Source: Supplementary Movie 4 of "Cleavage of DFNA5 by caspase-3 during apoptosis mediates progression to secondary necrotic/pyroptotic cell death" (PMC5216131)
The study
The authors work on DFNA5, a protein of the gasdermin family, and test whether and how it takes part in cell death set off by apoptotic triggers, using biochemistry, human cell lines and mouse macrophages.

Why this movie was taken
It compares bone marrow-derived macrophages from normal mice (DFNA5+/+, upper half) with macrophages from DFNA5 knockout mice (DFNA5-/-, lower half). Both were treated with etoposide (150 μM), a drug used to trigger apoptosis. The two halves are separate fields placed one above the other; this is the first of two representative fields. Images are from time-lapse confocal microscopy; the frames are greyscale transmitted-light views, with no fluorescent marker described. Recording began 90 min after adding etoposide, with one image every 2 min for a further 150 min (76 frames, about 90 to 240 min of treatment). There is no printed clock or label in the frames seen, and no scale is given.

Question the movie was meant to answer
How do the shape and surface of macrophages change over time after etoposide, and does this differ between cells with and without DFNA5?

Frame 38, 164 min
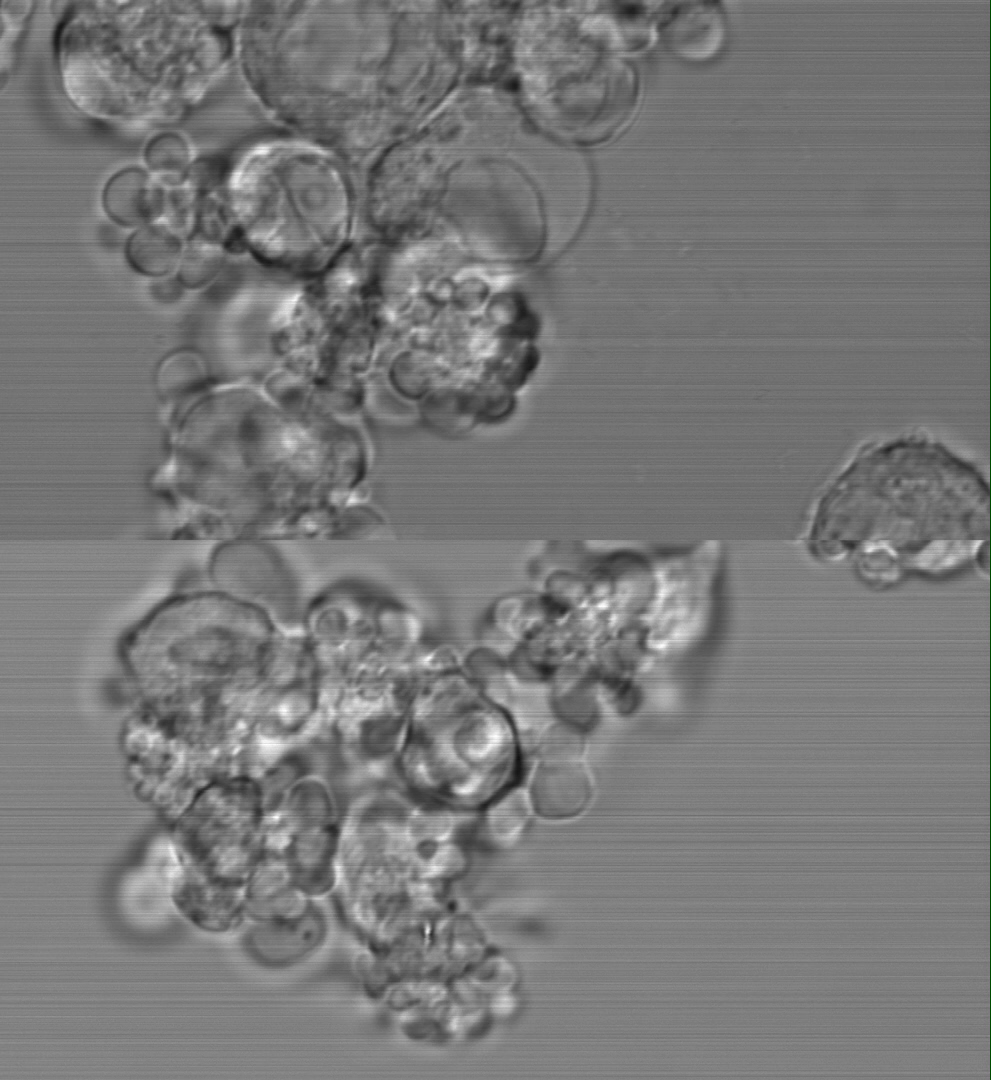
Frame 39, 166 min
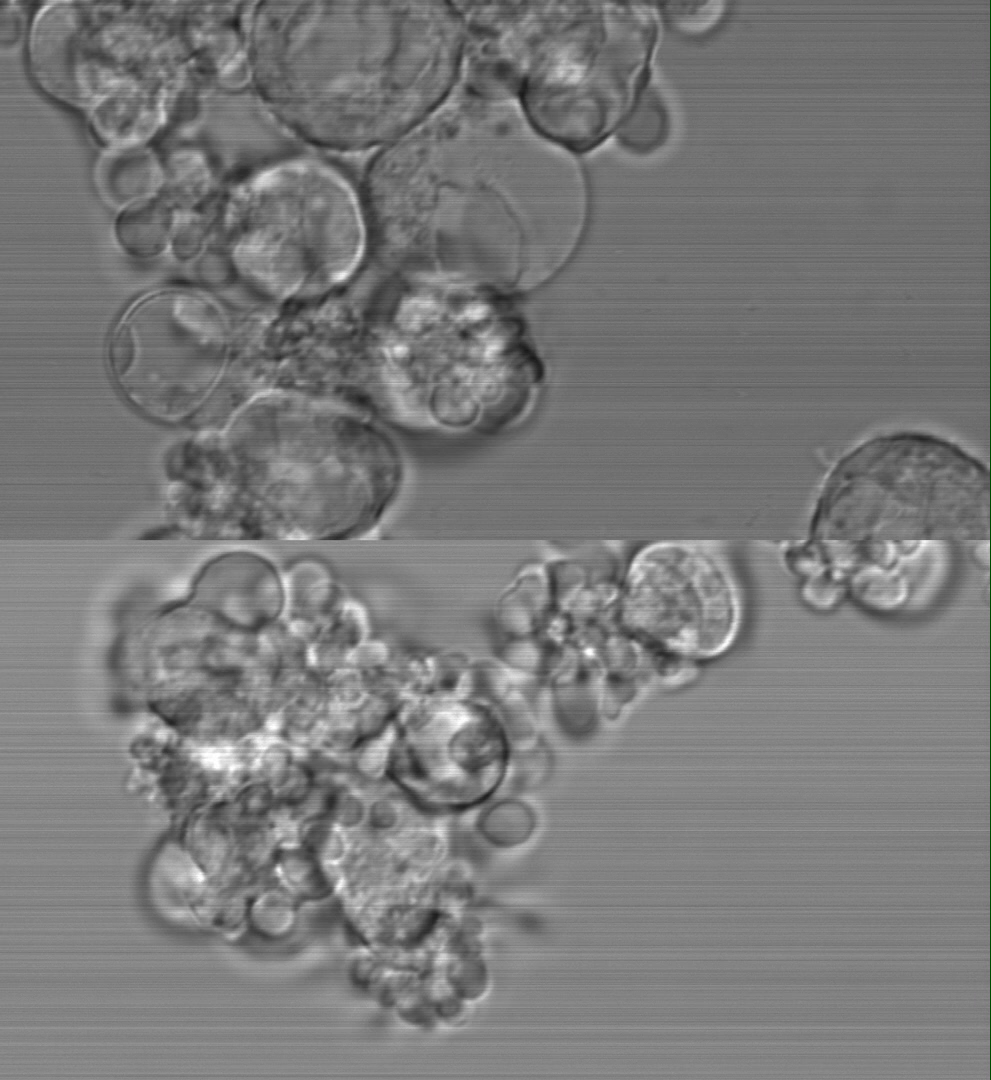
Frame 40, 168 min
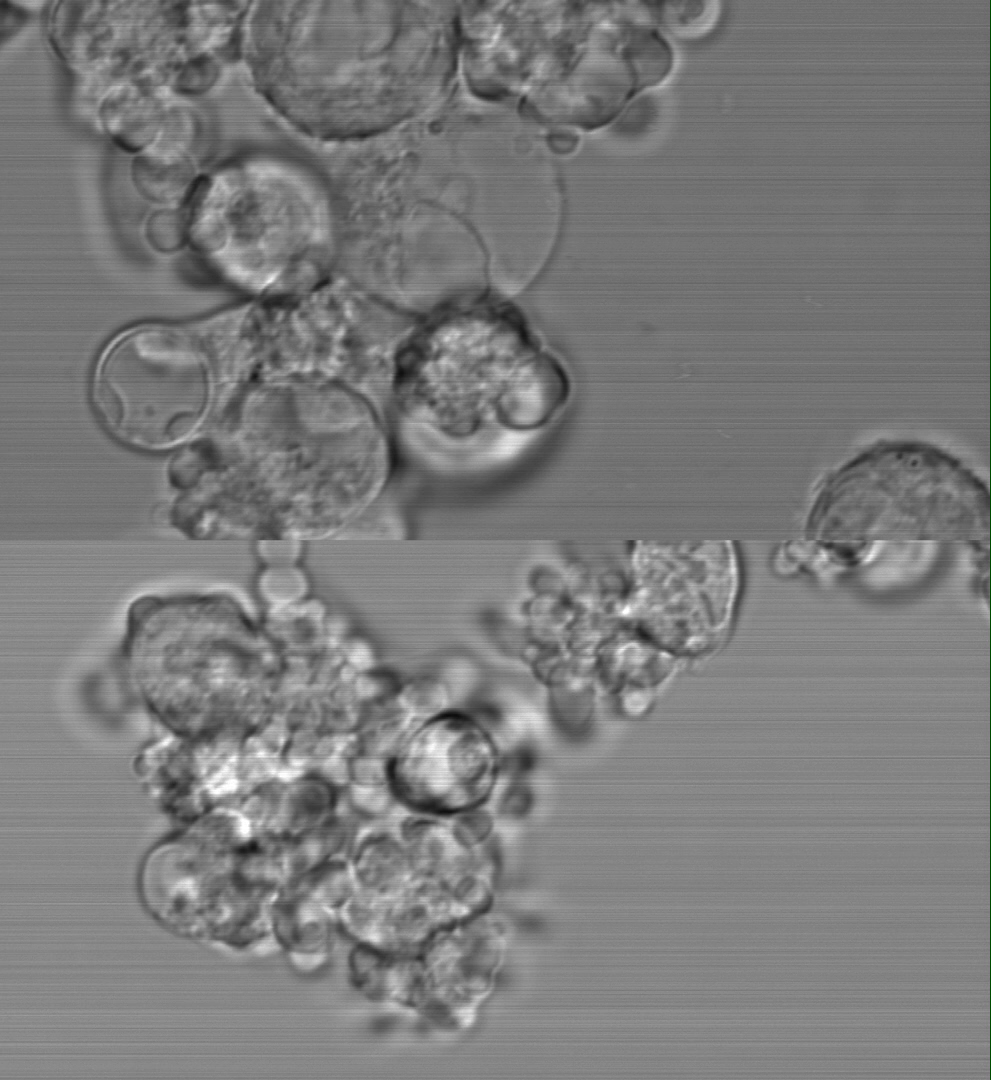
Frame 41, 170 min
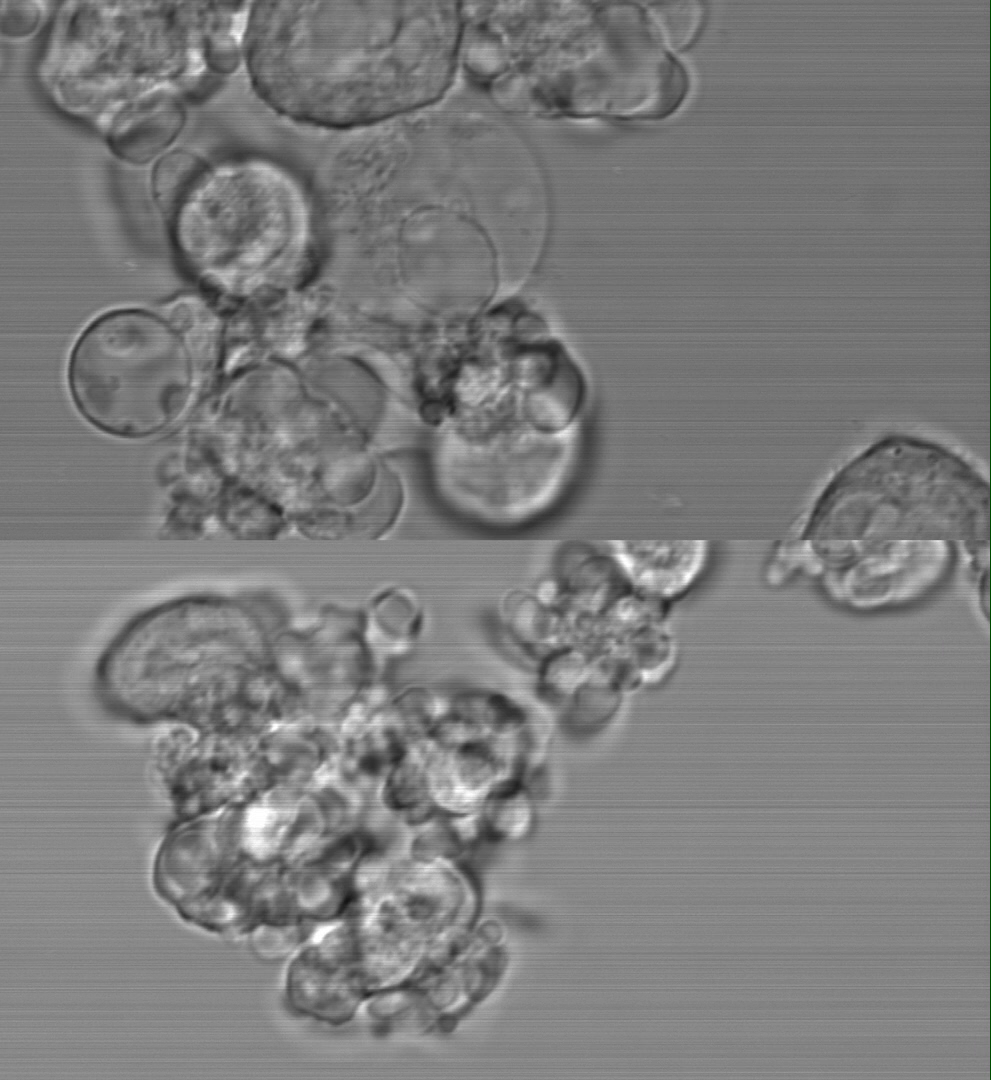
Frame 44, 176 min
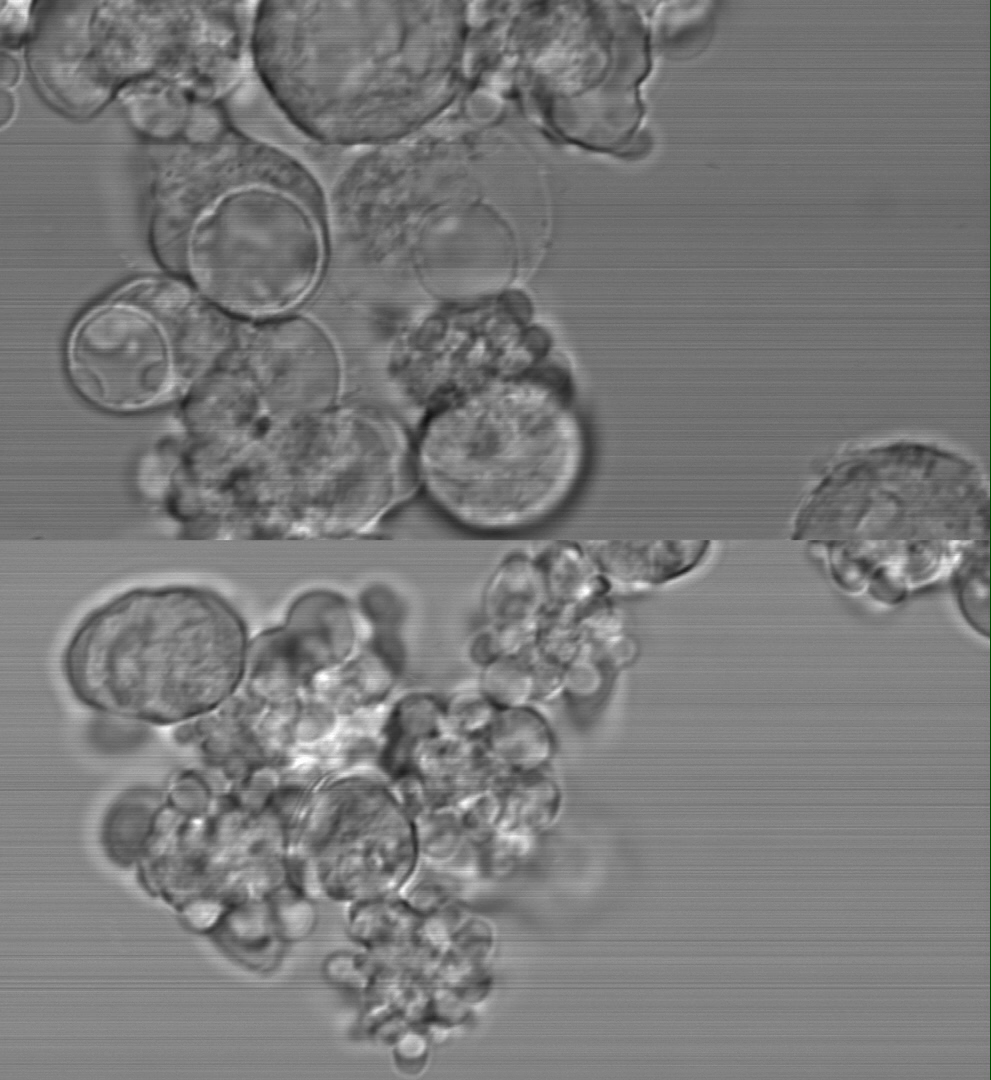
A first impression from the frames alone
The nucleus swells and clears before the plasma membrane loses its contrast. The frames show clear, thin-walled spheres with a few peripheral dense bodies inside cells that still have dark, sharp margins. In the edge cell the sphere is present from 166 min and the margin fades at 202-204 min. In the third cell the sphere is clear at 174 min and the membrane lifts away at 180-182 min. The lower-right dome shows a similar sphere at 208-210 min and becomes pale granules by 222 min. A nucleus diluted while the cell still looks refractile implies ion and water redistribution, chromatin decompaction or nuclear pore damage before protein leaks out, so lysis may have two stages. That the spheres are nuclei, and the cause, are inference. The lag differs widely between cells (about 8 to 40 min).

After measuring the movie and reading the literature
Condensed nuclei look clear before dying macrophages burst
In several dying normal macrophages the nucleus becomes a clear ball with dense lumps on its wall minutes to tens of minutes before the cell outline fades; no swelling was measured, and it looks like ordinary apoptotic DNA condensation followed by late bursting.

The decisive test, a DNA dye with a leakage dye in the same filmed cells, cannot be run on these movies. What follows rests on shape, plus stained stills from the paper.

Macrophages given etoposide shrink, bleb and condense their chromatin; those with DFNA5 then balloon and burst. The first reader saw clear spheres in still dark-edged DFNA5+/+ cells and took them for nuclei that swell before lysis.

The spheres are real. Of 8 normal cells that pale in the two WT fields, 4 clearly and 2 probably show one first; 1 does not and 1 is unreadable. The edge cell has it at 166 min and fades at 204-206; the third cell's lag is only about 6-8 min. The best case is Movie 5's right cell: one in-focus nucleus with several wall caps for at least 32 min, then a ghost between 208 and 210 min. The exception is Movie 5's centre cell, whose nucleus rounds without caps while the body is already fading.

Swelling was not found: 0 of 3 nuclei with a usable start size were larger at the clear stage (central 137 px at 90 min, 133-141 at 154-158). A shrinkage followed by re-expansion was not excluded. Later, two nuclei get smaller before paling (Movie 5 right 138 to 113 px, edge about 122 to 105), one during it, and two stay flat. Fit ranges are wide, so this is only a lead.

What the spheres are is best answered by Supplementary Fig. 10a. With the same drug at 4 h, DIC spheres match Hoechst, and DNA sits in clumps on the rim. One of two knockout cells, PI-negative and blebbing, has a similar DNA ring. So a hollow-looking nucleus can form without DFNA5 and without PI entry. I conclude, at about 80%, that this is ordinary apoptotic condensation, with lysis later. That the same holds in the filmed cells is inference.

It argues against chromatin decompaction. It does not show that the membrane is tight at the clear stage: GSDME lets 10 kDa dextran in before nuclear dye staining in another cell type, and the capped WT nuclei in the stills are PI-positive. Supplementary Fig. 11 cannot settle it, since about 24% of WT cells are double-positive at time zero.

The paper shows these end states but, in the passages and figures I read, does not order them in time. In GSDMD pyroptosis nuclear condensation accompanies rupture, so the order here fits apoptosis first. Little is left as new.

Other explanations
(a) Reader's reading: nucleus swells and dilutes through water or ion entry or nuclear pore damage. About 10%. For: round, taut, clear; the Movie 5 cell body grows 192 to 214 px between 180 and 208 min (it was 209 at 90 min, so this is a return to starting size). Against: no size gain in 3 of 3 cells; DNA is compacted at the wall in the stills, not decompacted; KO ring with PI excluded. Not excluded: re-expansion after an unseen shrinkage, or protein loss at constant size.
(b) Vacuoles or plasma-membrane blebs. About 4%. For: the edge sphere bulges like a bleb at 166-170 min; Movie 5's top-right dome may be one. Against: a second outline surrounds the edge sphere at 176-180 min; wall caps; Hoechst match in Supp. Fig. 10a.
(c) Focus: the nucleus merely becomes visible as the cell moves in z. About 6% as the whole cause. For: obvious focus changes in edge, third and dome. Against: Movie 5's right cell stays in focus from 176 to 208 min.
(d) Membrane already leaky to small molecules at the clear stage: compatible with the best explanation and untested. Hint for: both ballooned WT cells with such nuclei in Supp. Fig. 10a are PI-positive, but they look pale and may be past lysis. Supp. Fig. 11: double-positive WT cells rise from about 24% at 0 h to 42% at 3 h, but the high time-zero value and repeated pipetting prevent comparison with the movies.

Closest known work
Nearest: PMC5216131 (source, opened): same cells, drug and nuclear end states in Supp. Fig. 10a; the order in time is not given.
PMC6294780 (passages opened): GSDMD pyroptosis in primary macrophages; nuclear rounding and condensation coincide with loss of membrane integrity, ion flux and swelling come earlier. Same: nuclei get smaller around lysis. Differs: here the nuclear change comes well before paling in most readable cells; Movie 5's centre cell resembles their order.
PMC8720079 (passages opened): GSDME in Fas-treated L929 cells; 10 kDa dextran enters before SYTOX Blue stains DNA. Same: graded secondary necrosis. Differs: no nuclear shape in the passages read.
PMC10657445 (passages opened): NINJ1 loss lowers LDH release but not Sytox entry in secondary necrosis; cell swelling triggers NINJ1. Same: small and large permeability separate. Differs: no nuclear shape in the passages read.
PMC2713420, PMC6797504 (passages opened): caspase-3 nuclear events; drug-induced GSDME necrosis in macrophages; no such sequence in the passages. PMC6288192 (opened): no match for nuclear words.
Peripheral ring and clump stages of apoptotic chromatin are textbook knowledge; my searches did not return a paper stating them, so this rests on general knowledge.
Left as new: only the single-cell lags (about 6 to 40 min) and a possible late nuclear shrinkage.

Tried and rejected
Automatic polar edge tracing jumped to wrong edges; replaced by ellipse fits from hand-read boxes with overlays, where edge frame 47 and the third cell's frame-1 fit are visibly wrong and not relied on. Repeat fits with jittered starts gave ranges up to 18 px, so differences under about 10 px are not trusted; my earlier statement of a 30% nuclear volume loss is withdrawn. Fine-texture SD does not measure clearing: it falls in the third cell (6.4 to 4.1) but rises in Movie 5 right (5.1 to 13.7) as caps appear. Knockout fields: some shrunken cells show a bright lumen with a dense body (main 164-168 min, Movie 5 174-182 min) but overlap and focus prevent a count. Eight searches found no paper reporting nuclear swelling as a step of GSDME secondary necrosis; this limited search is not proof of absence.

